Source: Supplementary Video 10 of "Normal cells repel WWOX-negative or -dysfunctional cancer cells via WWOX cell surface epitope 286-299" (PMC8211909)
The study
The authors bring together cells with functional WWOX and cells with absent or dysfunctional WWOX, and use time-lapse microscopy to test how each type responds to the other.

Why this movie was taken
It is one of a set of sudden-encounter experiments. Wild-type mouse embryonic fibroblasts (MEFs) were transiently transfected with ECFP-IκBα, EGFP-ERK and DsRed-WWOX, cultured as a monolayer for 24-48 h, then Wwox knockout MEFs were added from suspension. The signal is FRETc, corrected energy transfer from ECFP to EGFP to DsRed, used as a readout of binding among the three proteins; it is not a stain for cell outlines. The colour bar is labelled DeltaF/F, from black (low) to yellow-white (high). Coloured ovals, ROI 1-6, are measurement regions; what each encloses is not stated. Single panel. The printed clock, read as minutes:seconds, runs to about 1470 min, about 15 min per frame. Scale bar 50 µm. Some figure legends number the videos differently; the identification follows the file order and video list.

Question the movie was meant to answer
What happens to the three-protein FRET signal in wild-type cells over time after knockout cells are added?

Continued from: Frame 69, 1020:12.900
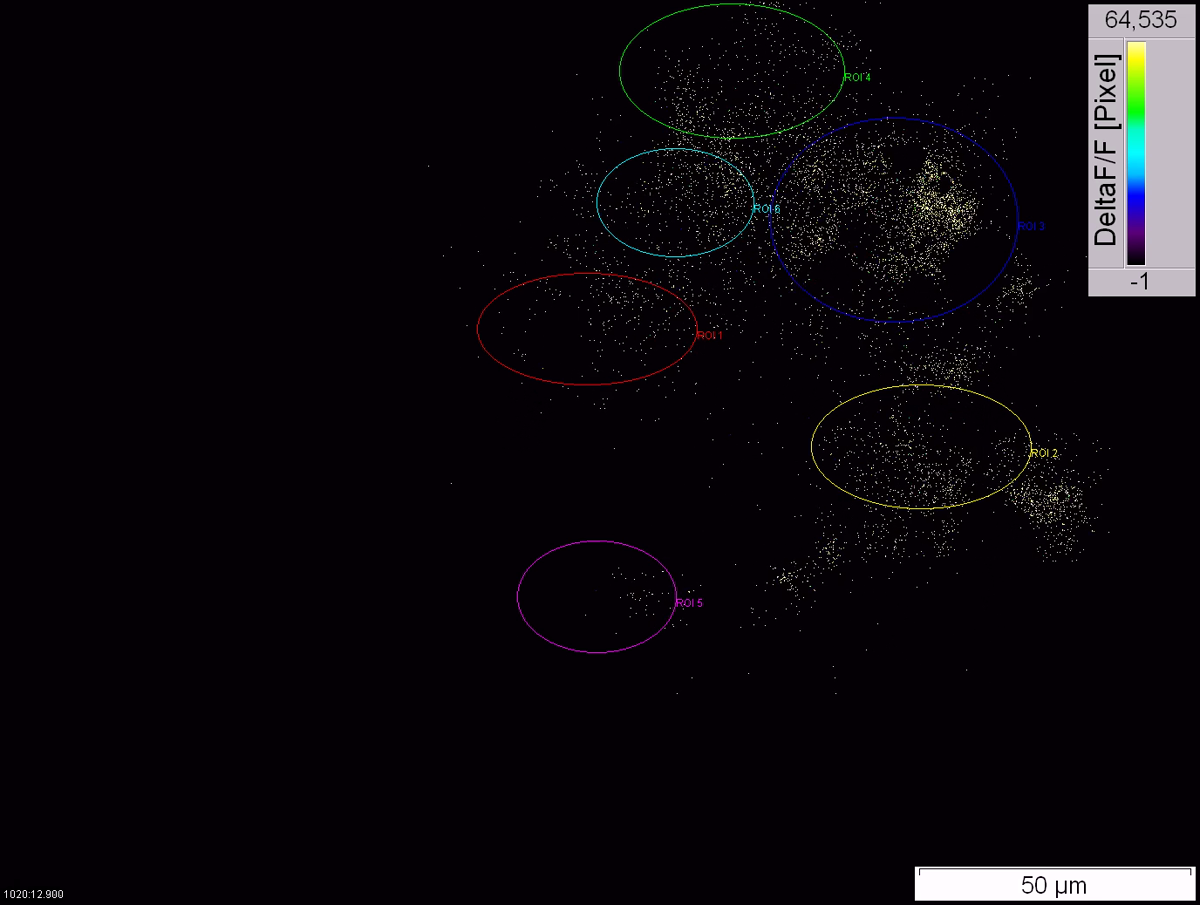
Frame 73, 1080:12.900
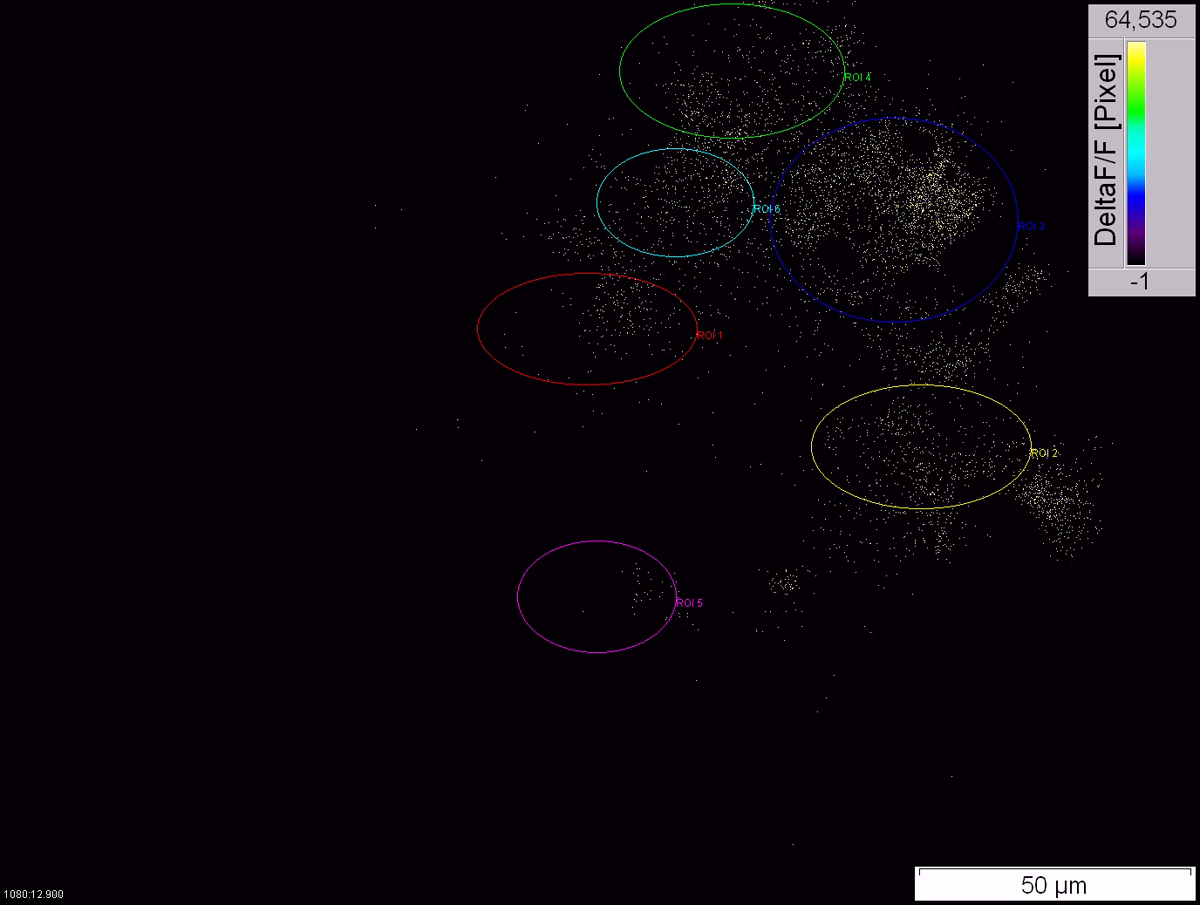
The two ROI 3 cells together form one broad sheet of three-protein FRET. Signal bridges their border from 1035 min and is nearly continuous across the middle by 1050 min, while the outer cell's core stays densest, broadens toward the border by 1065 min and loosens slightly by 1080 min. Transmitted light still shows the ridge between two flat neighbours, so the cells have not fused or rejoined; their signals simply meet. The inner cell is not emptied, so transfer from one to the other is not the cause.

The tiny rimmed gap in the outer cell disappears, so it was probably a fleeting fold. A signal-poor pocket about 7 µm wide remains in the lower part of the inner cell, over cell material rather than bare ground, and could be organelle-rich or thin cytoplasm.

ROI 2 thins modestly and the signal in its fibroblast's granular end shrinks to a focus over the granules. ROI 5 stays nearly empty although its cell is still present, whereas ROI 4 and the part of ROI 1 facing ROI 6 hold signal. The IκBα/ERK/WWOX signal thus survives in some cells and fades in others.

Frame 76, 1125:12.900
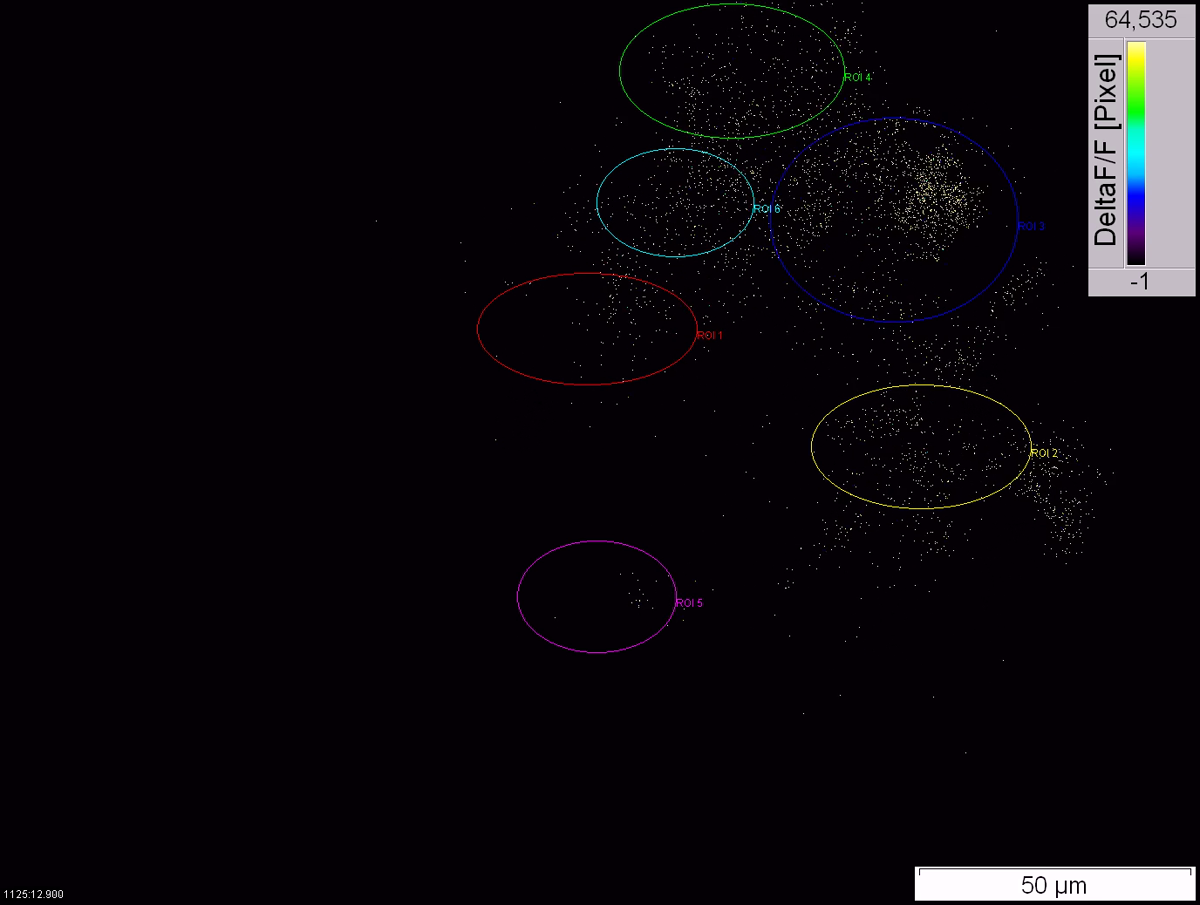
The wild-type fibroblasts peak again at 1095 min, begin to fall at 1110 min and thin together by 1125 min, when every signal-bearing region, including ROI 6, is down by roughly a quarter to two fifths in one step. A shared signal could be loosening the IκBα/ERK/WWOX complex, but a drop of the same kind in every cell, with no change in their shape in transmitted light, is at least as likely to be fluorescence detection until it persists. ROI 4 had reached its highest level so far at 1095 min, so its slow climb since about 825 min is interrupted rather than explained.

In ROI 3 the outer cell's core stays dense while the inner cell becomes sparse. A region that is thick, or rich in reporter or complex, would best survive a general loss, so nothing need have moved into the core.

Below ROI 2 the focus disperses by 1110 min, before the main drop, and is nearly gone by 1125 min. The granular end of the ROI 2 fibroblast beneath it is still in place, so only the signal has gone. Knockout contact cannot be read from this signal.

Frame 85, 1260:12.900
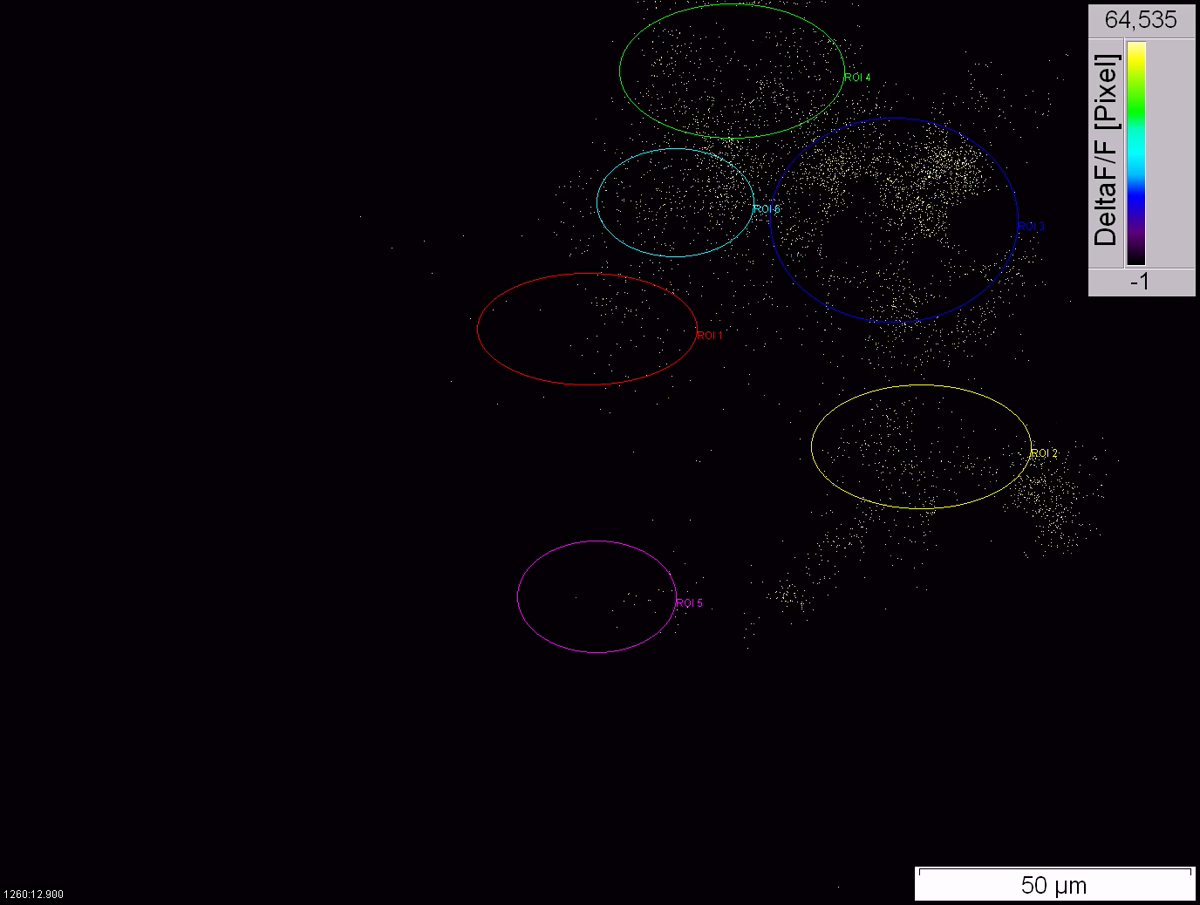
The wild-type fibroblasts regain much of their three-protein FRET by 1140 min, so the 1125 min loss was a brief dip, more likely detection than the complex coming apart. The signal then sags again to 1230 min before rising at 1260 min. ROI 4 stands out: it recovers to its highest level, more than twice that at 825 min, at 1140-1200 min, and keeps much of it. Cells there may be gaining complex or reporter, or crowding together.

In ROI 3 the outer cell's dense core survives and shifts about 3 µm away from ROI 2. By 1260 min a band links it to the inner cell across their border. Signal-poor pockets roughly 10 µm across lie in the lower part of each cell; transmitted light shows cell material under both, so they are not bare gaps. They could be nuclei or thin cytoplasm.

Below ROI 2 the diagonal strip returns from 1140 min and spans about 20 µm, with a small focus over granules at its outer end by 1260 min. It lies along the body of the ROI 2 fibroblast, so it marks part of that cell rather than a separate process. ROI 2 thins and ROI 5 stays sparse.

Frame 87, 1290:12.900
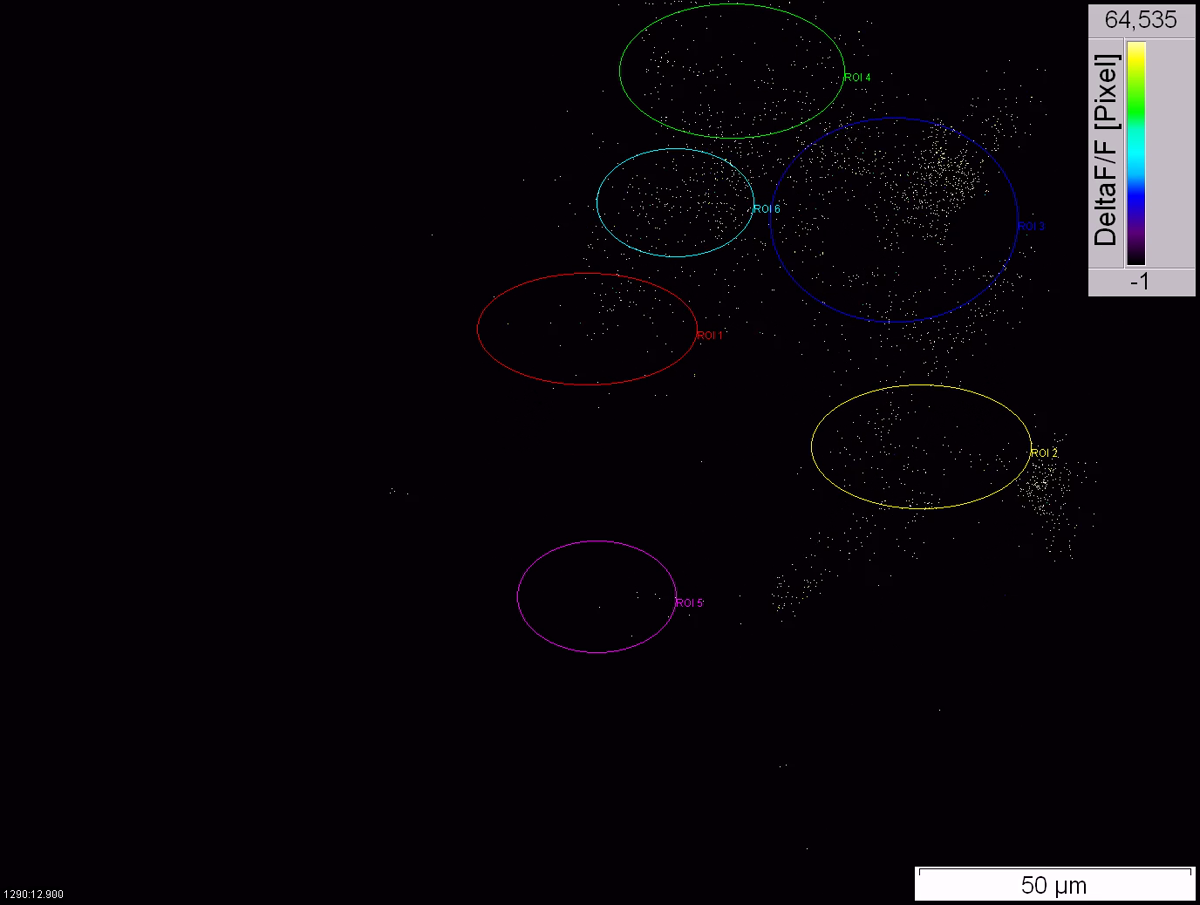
The wild-type fibroblasts lose three-protein FRET together by 1275 min and have not recovered by 1290 min: most regions, including ROI 2, 3, 4 and 6, fall a little further, to about half of their 1260 min level. This dip therefore outlasts the single low frame at 1125 min, and the IκBα/ERK/WWOX complex may be loosening across the group. Cell outlines and sharpness do not change in transmitted light and the reverse experiment shows no matching fall, so a fluorescence problem confined to this field also remains possible.

In ROI 3 the outer cell's core survives while the band across the border to the inner cell becomes sparse; the core is probably thicker or richer in reporters and would outlast a general loss without gaining complex. The signal-poor pockets persist in both cells, favouring real structure over noise.

The fibroblast outside ROI 2 loses about half its signal, then draws the remainder into a tighter focus by 1290 min. The signal along the ROI 2 fibroblast's tapering end fades although that part of the cell stays in place.

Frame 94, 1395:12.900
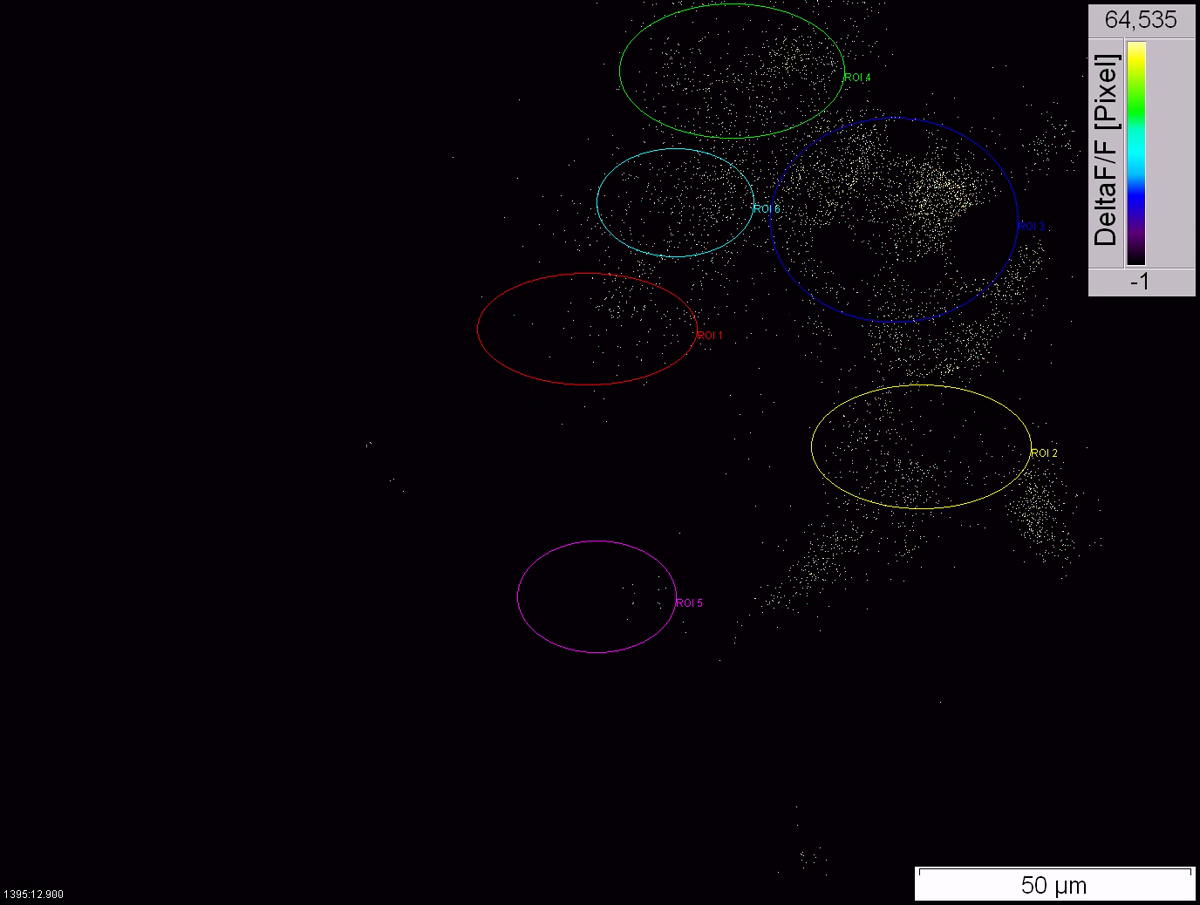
The wild-type fibroblasts keep their three-protein FRET low for about two hours and then regain it in one step. The group reaches its lowest late level at 1305 min, stays at roughly half to three quarters of the 1260 min signal through 1380 min, and nearly doubles at 1395 min in ROI 2, 3, 4 and 6 alike. So long a low spell is harder to dismiss as noise than a one-frame dip and could be loosening of the IκBα/ERK/WWOX complex, but recovery of every cell within 15 min, with no change in shape, looks more like detection than independent re-docking.

In ROI 3 the outer cell's core persists throughout, while the inner cell's signal returns only at 1395 min. ROI 4 develops a denser patch toward its border with ROI 3 from 1350 min, and ROI 5 stays nearly empty. A lasting arc appears beneath ROI 3, over cell margins that curve around the outer cell.

Below ROI 2 the outer focus disperses and signal thickens nearer ROI 2. The long process of the ROI 2 fibroblast remains extended in transmitted light, so signal has redistributed inside it and the cell has not pulled back.

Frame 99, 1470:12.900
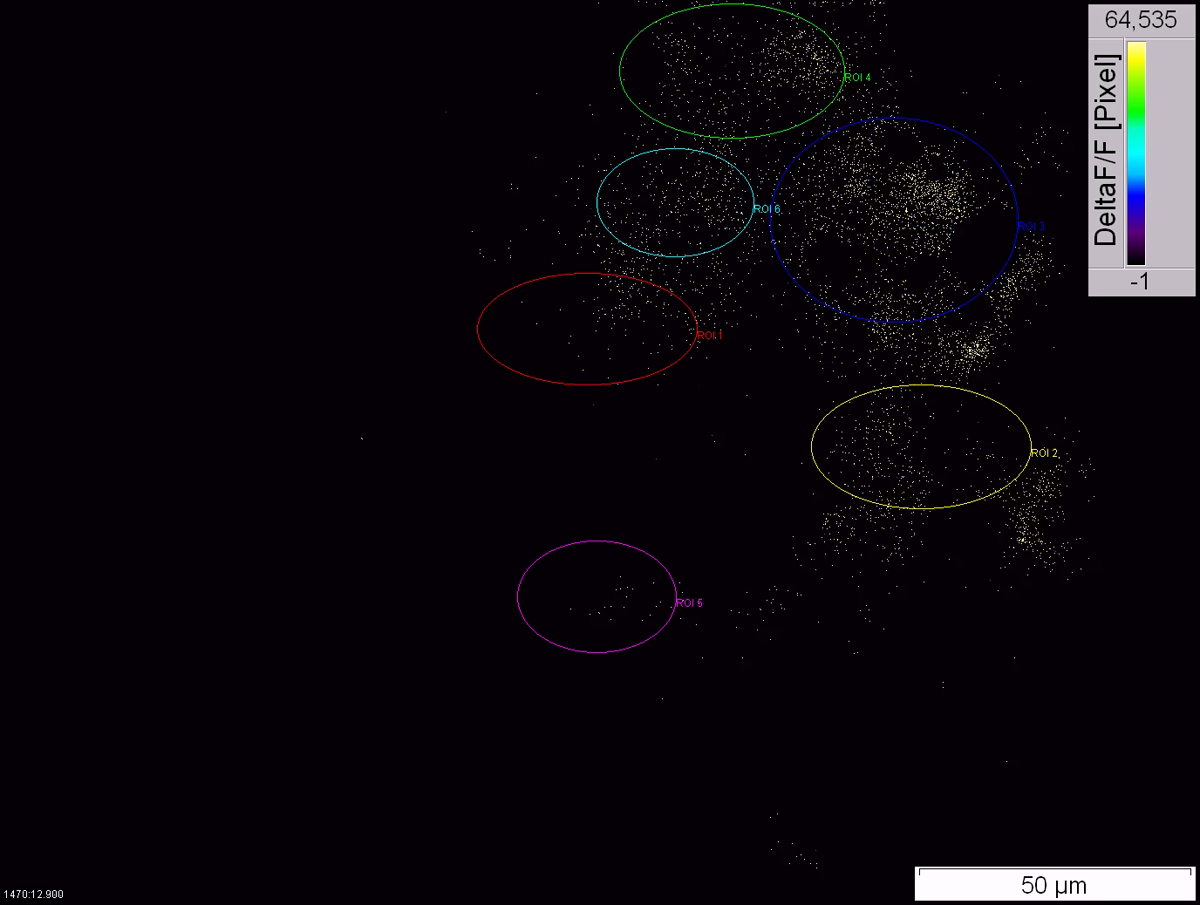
The wild-type fibroblasts still carry patchy three-protein FRET after about 24.5 h. A one-frame fall at 1410 min reverses over 1425-1440 min, so the step up at 1395 min largely returns and holds. The inner ROI 3 cell falls with the group and regains nearly its 1395 min level by 1455-1470 min; the outer cell keeps the dense core. The two cells remain flat neighbours with a clear border in transmitted light, and neither is breaking up.

Below ROI 2 the outer part of the diagonal strip shrinks to a remnant by 1440 min while signal collects nearer ROI 2. The fibroblast's long process is still extended, so it is losing signal there rather than retracting. The arc beneath ROI 3 condenses to a focus about 5 µm wide, perhaps a thickened cell margin or locally concentrated IκBα/ERK/WWOX complex.

ROI 5 remains almost empty although its cell is present and spread. The group therefore ends at a level it had already reached earlier, with cell-specific differences and no lasting rise across the field. Nothing in this signal identifies knockout cells, so their effect cannot be assigned.

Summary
Wild-type fibroblasts carrying ECFP-IκBα, EGFP-ERK and DsRed-WWOX give three-protein FRET when the tags come within about 10 nm, so the signal suggests that an NF-κB inhibitor, a growth/stress kinase and the WWOX adaptor share a complex; reporter content and cell thickness shape it too. The apparent onset at 45 min probably comes from the baseline, because the faint signal at 0-30 min already has the same pattern and the reverse experiment (Supplementary Video 8) jumps at the same time. The group then fluctuates, with low spells at 180-225 and 1275-1380 min and shorter dips.

The clearest cell event is in ROI 3. Aligned with the transmitted-light movie of the same field (Supplementary Video 11), a flat fibroblast rounds up at 510-525 min, stays round until 615, becomes two bodies by 645, and these respread as flat neighbours by about 870 min: most likely a division, with the signal following cell shape. Signal stays higher there afterwards. It also rises several-fold in a fibroblast outside ROI 2 and slowly in ROI 4, but disappears from the ROI 5 cell after 945 min. At 1470 min it persists in ROI 3, 4, 6 and part of ROI 2.

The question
The three-protein FRET signal is held near zero at 00:12.889, is patchy from 45 min, is broadest at about 870-1095 min and is still present at 1470 min at a lower level. Much of the mid-movie gain lies in ROI 3 (about 2-3 times its level at 45 min), with smaller gains elsewhere, so there is no strong group-wide activation. In Supplementary Video 8 the reporter-carrying knockout cells become far denser: the densest 10 µm patch is 88% filled, against at most 34% here on the same printed scale. This fits the authors' description that the signalling is not activated effectively in wild-type cells.

The movie answers the question partly. It gives the time course and shows that it is weak, but the baseline hides the first 30 min. Rounded cells are visible only in the companion movie, where neither cell type is marked, and no no-addition control is shown, so contact cannot be established as a cause.

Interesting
1. The ROI 3 region keeps more signal after its cell divides and the pair has flattened (870-1110 min) than before rounding. Docking could rise after mitosis, or reporters could accumulate. Confidence is fairly high for rounding and respreading, moderate for division, low for docking. A DNA marker and separate donor and acceptor traces would test it.

2. The ROI 5 cell loses its signal from 945 min while it stays spread in place with a clear nucleus. It may dismantle the complex or lose a reporter. Confidence is high that the cell did not leave, low for mechanism. Per-reporter intensities would decide.

3. A rounded cell below ROI 2 settles and spreads by 165 min and gains signal as it does so. If it is an added knockout cell, which should be dark, part of FRETc is background or leakage. Confidence is moderate that the gain follows spreading, low for identity. Labelling the added cells and imaging untransfected cells would test it.

